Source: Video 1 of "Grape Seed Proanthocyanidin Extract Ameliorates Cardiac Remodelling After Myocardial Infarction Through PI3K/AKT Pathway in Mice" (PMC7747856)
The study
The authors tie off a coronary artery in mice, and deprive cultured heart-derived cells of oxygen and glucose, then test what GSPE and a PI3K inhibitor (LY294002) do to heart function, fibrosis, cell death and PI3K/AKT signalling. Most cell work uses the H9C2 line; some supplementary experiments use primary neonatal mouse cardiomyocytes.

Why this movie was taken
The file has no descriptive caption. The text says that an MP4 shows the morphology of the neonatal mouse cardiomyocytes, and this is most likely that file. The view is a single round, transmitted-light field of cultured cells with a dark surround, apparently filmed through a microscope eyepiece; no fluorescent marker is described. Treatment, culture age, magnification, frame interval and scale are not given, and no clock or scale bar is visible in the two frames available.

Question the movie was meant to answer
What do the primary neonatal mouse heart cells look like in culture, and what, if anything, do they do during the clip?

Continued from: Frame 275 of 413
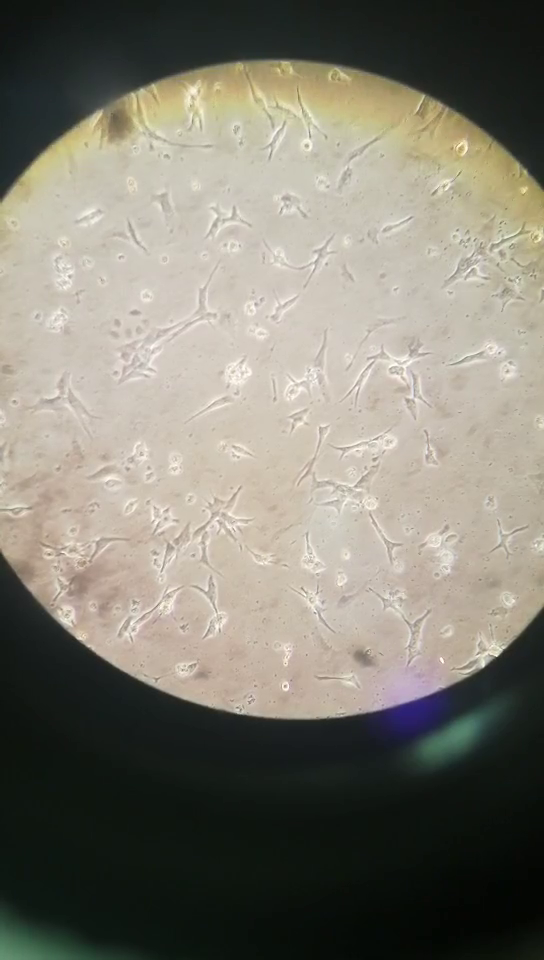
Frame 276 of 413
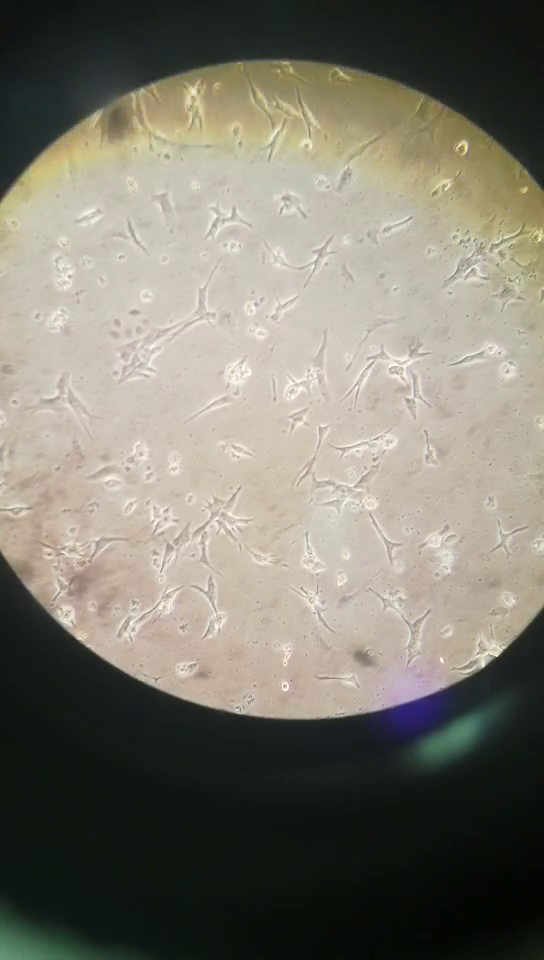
The elongated cluster is finishing its contraction in this single step, still shortening slightly, while the longer foot of the arch relaxes from its rare beat near frame 269. The compact foot begins its own next beat. One foot letting go as the other starts to pull shows again that they are paced separately.

As the shade deepens over the margin, the long spindle cell's upper tail fades, but its body stays the same distance from the darker cell at its lower end. The round cell inside the shade now looks more sharply edged on one side. This is most likely a change from haloed to relief-like contrast as the light path shifts, and not swelling, blebbing or detachment. In the clearer area, the star-shaped cell's curved tether and the junction of the cluster right of centre keep their shapes.

At ordinary video speed, still a guess, about a thirtieth of a second has passed, a small part of a twitch and far too short for a process to grow or crawl.

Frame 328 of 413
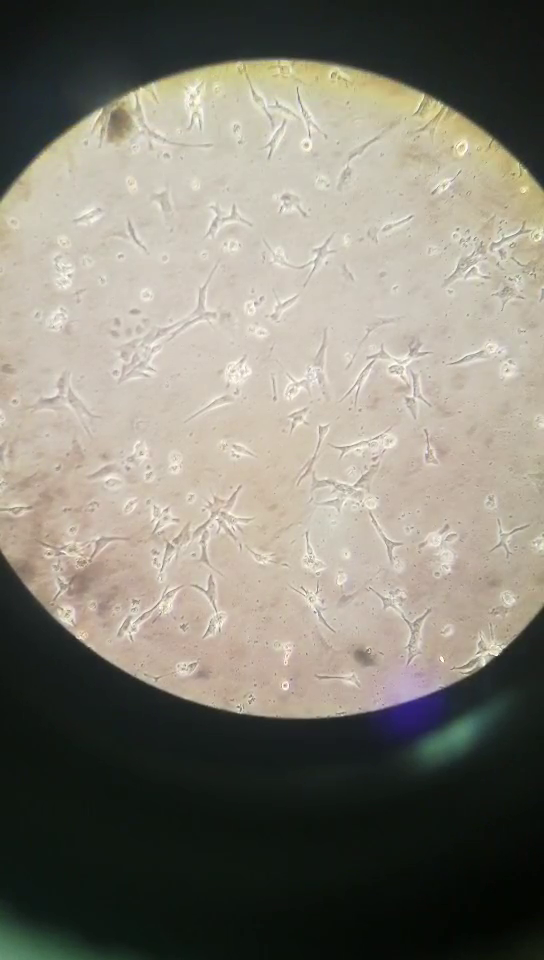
The heart cells go through many unsynchronised beats. The elongated cluster peaks near frame 277 and is back at rest about ten frames later. The compact foot of the arch contracts near 280, 299 and 316, keeping the steadiest and fastest rhythm in the field. The multi-armed cluster above the arch contracts near 289 and 325, each time with its distant triangular partner, and the broad cluster near 294 and 319. A compact bright cluster near the centre twitches near 305. The cluster right of centre, quiet since about frame 232, twitches at its junction near 318.

If playback is at ordinary video speed, still a guess, about 1.7 seconds has passed. A steady rhythm in one group beside long pauses in another suggests that the groups differ in pacemaking drive, perhaps through their ion channels, calcium handling or load of attached fibroblasts; the movie cannot say which.

As the shade thins to a rim, the long spindle cell shows its upper tail again at the same length, and the round cell nearby loses its sharp, one-sided edge without moving. A real bleb or swelling would be unlikely to reverse in step with the light, so those changes were optical.

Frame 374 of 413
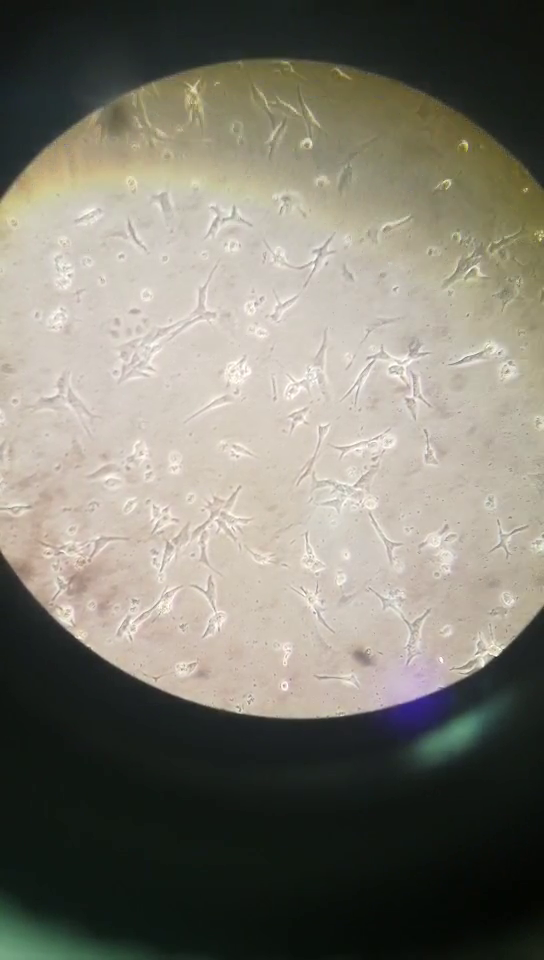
All but the slowest heart-cell groups beat in this interval. The branched marginal cluster contracts near frame 336, before the deepest shade, and the compact foot of the arch contracts near 337 and 355 and begins again near 370. The broad cluster peaks near 345 and 367, the elongated cluster near 347, and the multi-armed cluster and its triangular partner together near 359. The longer foot of the arch contracts near 361, about 90 frames after its last beat. The cluster right of centre is again at rest.

At ordinary video speed, still a guess, about 1.5 seconds has passed and the clip has run about 12. The slow groups pace at roughly one beat every two to four seconds. Temperature could contribute: cooling slows or interrupts beating in such cultures (PMC11625229), and cells filmed outside an incubator may cool, but cooling alone would not explain why a neighbour beats several times faster.

The long spindle cell loses much of its upper tail to low contrast as the shade advances, yet the tail showed at full length when the shade thinned midway, so it was not retracted. Late in the interval the shaded margin is too poor in contrast to test for beating.

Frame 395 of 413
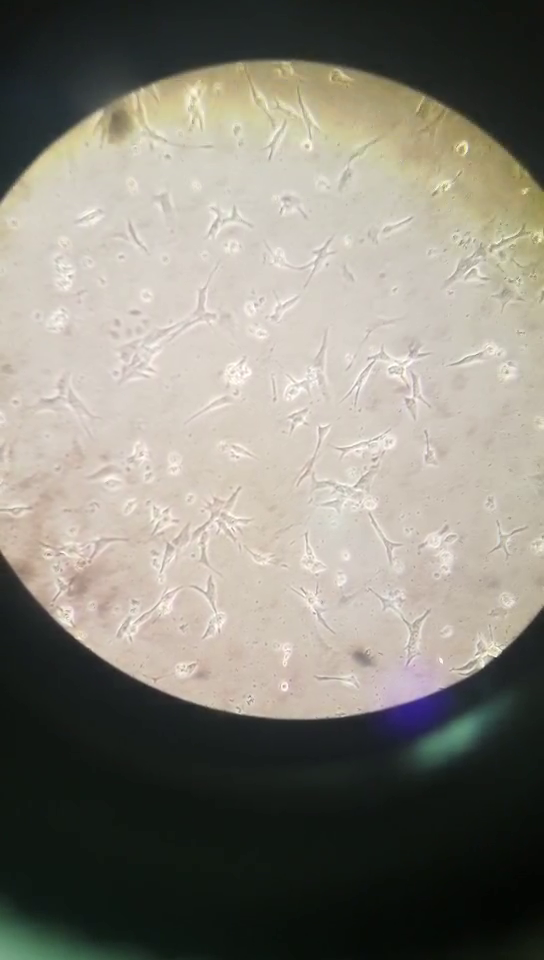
Mainly the fastest group beats in this interval. The compact foot of the arch contracts near frames 375 and 391, keeping its short cycle. The broad cluster finishes relaxing at the start and then rests, and the multi-armed cluster above the arch rests until about frame 394, when it and its triangular partner begin to shorten together. The cluster right of centre twitches near 394, after a pause of more than 70 frames. These pauses are diastole-like rests between beats and not a loss of function, since the same cells have contracted before.

The shade thins, deepens again and finally withdraws, so slow movements that appear in the marginal cells here follow the light and cannot be read as beats. Small bodies around the branched marginal cluster stand out sharply again, but they were also visible when the shade first thinned, so this is not a burst of blebbing. The long spindle cell regains its upper tail at the same length, and a thin process near the opposite shaded margin reappears far too fast for actin-driven growth. At ordinary video speed, still a guess, about 0.7 seconds has passed.

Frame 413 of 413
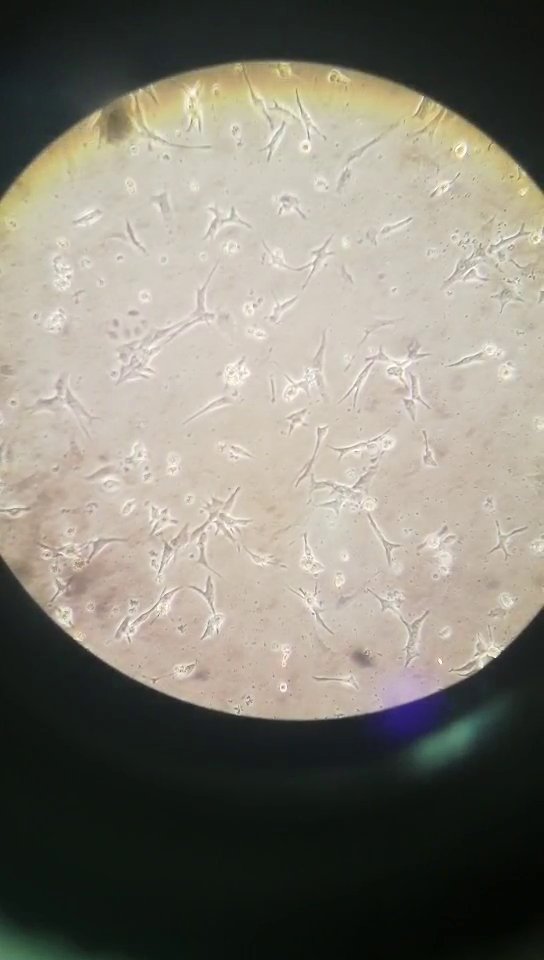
The heart cells end the clip still beating. The multi-armed cluster above the arch peaks near frame 398 with its triangular partner and relaxes by about 407, the broad cluster peaks near 402, and the cluster right of centre relaxes from its latest twitch. The elongated cluster starts a new contraction near frame 407 and is still shortened when the clip stops.

Taken over the clip, which lasts about 14 seconds at ordinary video speed (a guess), the compact foot of the arch beat about 19 times, the broad cluster 14, the multi-armed cluster 12, the elongated cluster six, and the longer foot and the cluster right of centre four each. Repeated shortening and relaxation confined to particular cells identifies functional myocytes. It also shows that most groups pace themselves independently, while cells within a cluster move together, either electrically coupled or pulled by a neighbour.

The long spindle cell keeps its whole upper tail and the star-shaped cell its curved tether, neither with a convincing twitch; they could be fibroblasts, or quiet or injured myocytes. The movements are only about 1% of a cluster's span, so weaker beats may be missed. The clip says nothing about treatment or GSPE.

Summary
These are probably primary neonatal mouse heart cells, sparsely attached and partly spread, and many of them beat. Several separate cells and clusters shorten and relax repeatedly between frames 1 and 413, about 14 seconds if playback is at ordinary video speed, which is a guess. The pulls are small, about 1% of a cluster's span, and stay within particular cells while neighbours and debris hold still. In other work, such a twitch follows when depolarisation admits calcium, the sarcoplasmic reticulum releases more, and myosin shortens the sarcomeres until calcium is pumped away; each twitch here lasts about 0.3 to 0.5 seconds at that speed, as this predicts.

The groups keep different rhythms. The compact cluster at one foot of an arched process beats about every 0.65 seconds, the broad cluster and the multi-armed cluster about once a second, and the elongated cluster, the arch's other foot and the cluster right of centre only every two to four seconds. Cells within a cluster move together, but most clusters ignore each other. Marginal cells seemed to lose fine processes when shaded (frames 203 and 276) but showed them again when the shade cleared (frame 413), so that change was optical.

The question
The movie answers this well. Frames 1, 107 and 413 show spindle-shaped, star-shaped and branched cells, some touching, with round, bright cells among them and much bare substrate. During the clip, several beat spontaneously, which is good evidence that the culture contains living, contractile myocytes. The notes cover, for example, the multi-armed cluster starting a beat between frames 120 and 122 and the elongated cluster contracting across frame 275. I saw no crawling, spreading or detachment, and 14 seconds is too short to judge those. Cells that did not visibly twitch could be fibroblasts, quiet or injured myocytes, or myocytes beating too weakly to resolve. The movie does not establish culture purity, treatment or any GSPE effect.

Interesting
First, the two feet of one arch keep separate time, about 19 beats against four. Either the arch has a gap, or it lacks the gap junctions to carry an impulse, or a fibroblast blocks it. Confidence in the different rhythms is high, in the cause low. Connexin 43 staining, dye transfer and calcium imaging along the arch would test this.

Second, a triangular cell beats within about a frame of the multi-armed cluster, 12 beats out of 12, across a gap of several cell widths. A small spindle cell between them moves weakly in step, so a bridge of thin processes or fibroblasts may link them; in other work, fibroblasts can join and synchronise two groups of myocytes (PMC3123623). Confidence in the synchrony is high, in the bridge low. Cutting the intervening cell, or staining it for vimentin and troponin T, would tell.

Third, many round, bright cells and a patch of small, dark oval bodies beside the elongated cluster do not move with the beat. The round cells could be dying, dividing or poorly attached; the oval bodies could be nuclei of flat cells, blood cells or fragments. Confidence in their identity is low. Annexin V with propidium iodide, phospho-histone H3, and DNA and TER-119 stains would separate these.

